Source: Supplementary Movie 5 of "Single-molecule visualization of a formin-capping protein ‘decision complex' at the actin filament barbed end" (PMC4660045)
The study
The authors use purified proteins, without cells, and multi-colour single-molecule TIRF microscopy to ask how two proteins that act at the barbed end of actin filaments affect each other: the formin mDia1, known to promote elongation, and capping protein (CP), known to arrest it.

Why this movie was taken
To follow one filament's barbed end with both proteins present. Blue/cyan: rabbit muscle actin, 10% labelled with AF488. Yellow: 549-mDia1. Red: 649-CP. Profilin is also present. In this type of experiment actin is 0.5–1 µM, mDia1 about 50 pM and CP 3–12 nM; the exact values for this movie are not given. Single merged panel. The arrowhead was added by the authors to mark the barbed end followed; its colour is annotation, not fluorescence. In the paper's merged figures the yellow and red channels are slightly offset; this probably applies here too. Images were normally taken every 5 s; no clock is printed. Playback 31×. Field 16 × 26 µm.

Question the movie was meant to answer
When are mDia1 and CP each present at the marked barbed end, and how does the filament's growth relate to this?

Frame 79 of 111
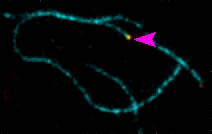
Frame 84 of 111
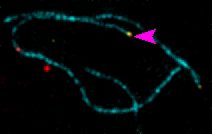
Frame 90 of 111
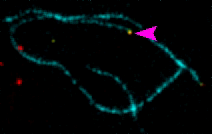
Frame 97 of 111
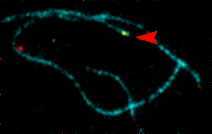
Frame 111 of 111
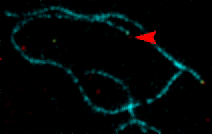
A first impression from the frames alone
MDia1 leaves the capped end backwards onto the filament's side before it is lost. Seen: after about 120 s of shared arrest, the 549-mDia1 spot sits about 0.7-1 µm behind the visible actin end for about four frames, swings with the filament, then disappears, while faint CP stays past the end and growth does not resume. In frame 98 alone an mDia1-like spot lies on the neighbour's side about 3 µm away. Caution: the fixed surface mDia1 spot is also dark in frame 98, so that one frame may have reduced 549 signal, but the surface spot returns later and the tip's formin does not. Inference: FH2 may be pushed off the terminal subunits yet keep encircling the filament and slide toward the pointed end, making a side-bound intermediate between the shared and CP-only end. Transfer to the neighbour is only a weak possibility. A different mDia1 landing on the side as the original left or bleached would look similar.

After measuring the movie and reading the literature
Displaced formin slides back along its filament
After sharing the filament end with capping protein, one formin sat about 1 µm back along the same filament for four frames and then vanished, just as the authors' own movie legend says.

Limits first. This is one event, at 5 s steps, in a compressed merged movie. CP is faint while the formin is displaced, contour length was not measured, and absence of retreat without CP was not tested. Encirclement and cause are not visible here.

Within those limits the observation holds. During the second shared arrest, the mDia1 and CP spots keep a constant offset, which the authors introduced for display. After subtracting it they agree within 0.65 px in 8 of 8 frames, 86-93. In 4 of 4 frames, 94-97, the formin is 0.8-1.1 µm behind CP, on actin, at unchanged brightness, and moving with the filament. It is gone from the end in frame 98. CP is seen again afterwards, and the end does not advance in the frames where it can be located; the paper's trace for this filament is flat.

The best explanation is that the formin left the terminal subunits but stayed on the filament's side, able to slide. A second formin landing as the first left is the main rival: side landings happen, as in Movie 4 while the end formin is still present. Equal brightness, no frame with both, and a position within about two diffusion lengths make it less likely, not impossible. Among three other CP movies, Movie 6 shows clear sliding and return, Movie 3 a faint probable retreat, and Movie 4 none. A mixture is expected, since the paper reports sliding in 43% of measurable dissociations.

The finding is not new. The legend of this very movie says that mDia1 slid away from the end and then dissociated. Fig. 4 gives position records and a diffusion coefficient, Fig. 5b draws the capped filament with sliding mDia1, and Supplementary Fig. 5 marks the change near 465 s, which is frame 94. Later EM of mDia1 along filament cores (PMC9816646) supports the first reader's encircling idea, but this movie does not. Movement specifically toward the pointed end is not supported; the paper finds a random walk.

Only the frame-98 spot on the neighbouring filament is unmentioned in the passages I read. It lies about 2.9 µm away, in a frame where 549 signal is the lowest of 22, half under the arrowhead, with its site hidden in adjacent frames. Sliding could not carry the formin there in 5 s. An unrelated landing is the more ordinary reading, and one frame cannot decide.

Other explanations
1. A different mDia1 lands on the side as the original leaves. About 6%. For: side landings occur; in Movie 4 a side spot appears at frame 46 while the end formin is still present; identity is not traceable across a 5 s gap. Against: equal brightness, no frame with both, a position within about 2 rms of the end, and no other sustained side-bound spot on this filament in the peak scan, though that scan masks the arrowhead.
2. Registration error or filament swing between sequential exposures. Under 1%. Against: 8 of 8 preceding frames within 0.65 px, 4 of 4 then 6.6-8.9 px; actin extends past the formin.
3. Regrowth past the formin. Under 1%. Against: flat length in Supplementary Fig. 5 and end position not advancing in readable frames.
The final loss could be photobleaching: at the paper's 0.0009±0.0009 per s about 2% in 20 s; not excluded for one event.

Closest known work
PMC4660045 (source paper, opened): the identical event in this movie's legend, with population data. Nothing is left as new in the retreat itself; only the single frame-98 spot is unmentioned in the passages read.
PMC9816646 (opened, passages): cites the 2015 sliding and shows by EM mDia1 FH2 along filament cores. Differs: fixed samples, no CP.
PMC10326068 (opened, passages): formin, CP and twinfilin at one end; no sliding found in the passages read.
PMC4660058 (opened, keyword search without a match): joint formin/CP ends by kinetics.
The source cites earlier DAAM1 sliding (its ref. 31); not found or opened.

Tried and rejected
Automatic CP fits and a CP-aligned kymograph locked onto the edge of the authors' arrowhead; their separations (1.55-2.18 µm) were dropped for hand-seeded fits excluding the arrow. The automatic actin-end finder locked onto the neighbour or arrow in frames 88-96, 105-107 and 109; only the other frames are used. The first fixed-spot box missed the spot and was redrawn. An earlier retreat or second formin, suggested by two-lobed tip spots before frame 94, was not adopted because mDia1-CP fits stay within 0.65 px in frames 86-93. Movie 3 yellow-peak positions after frame 85 jump between actin speckles and are not counted.

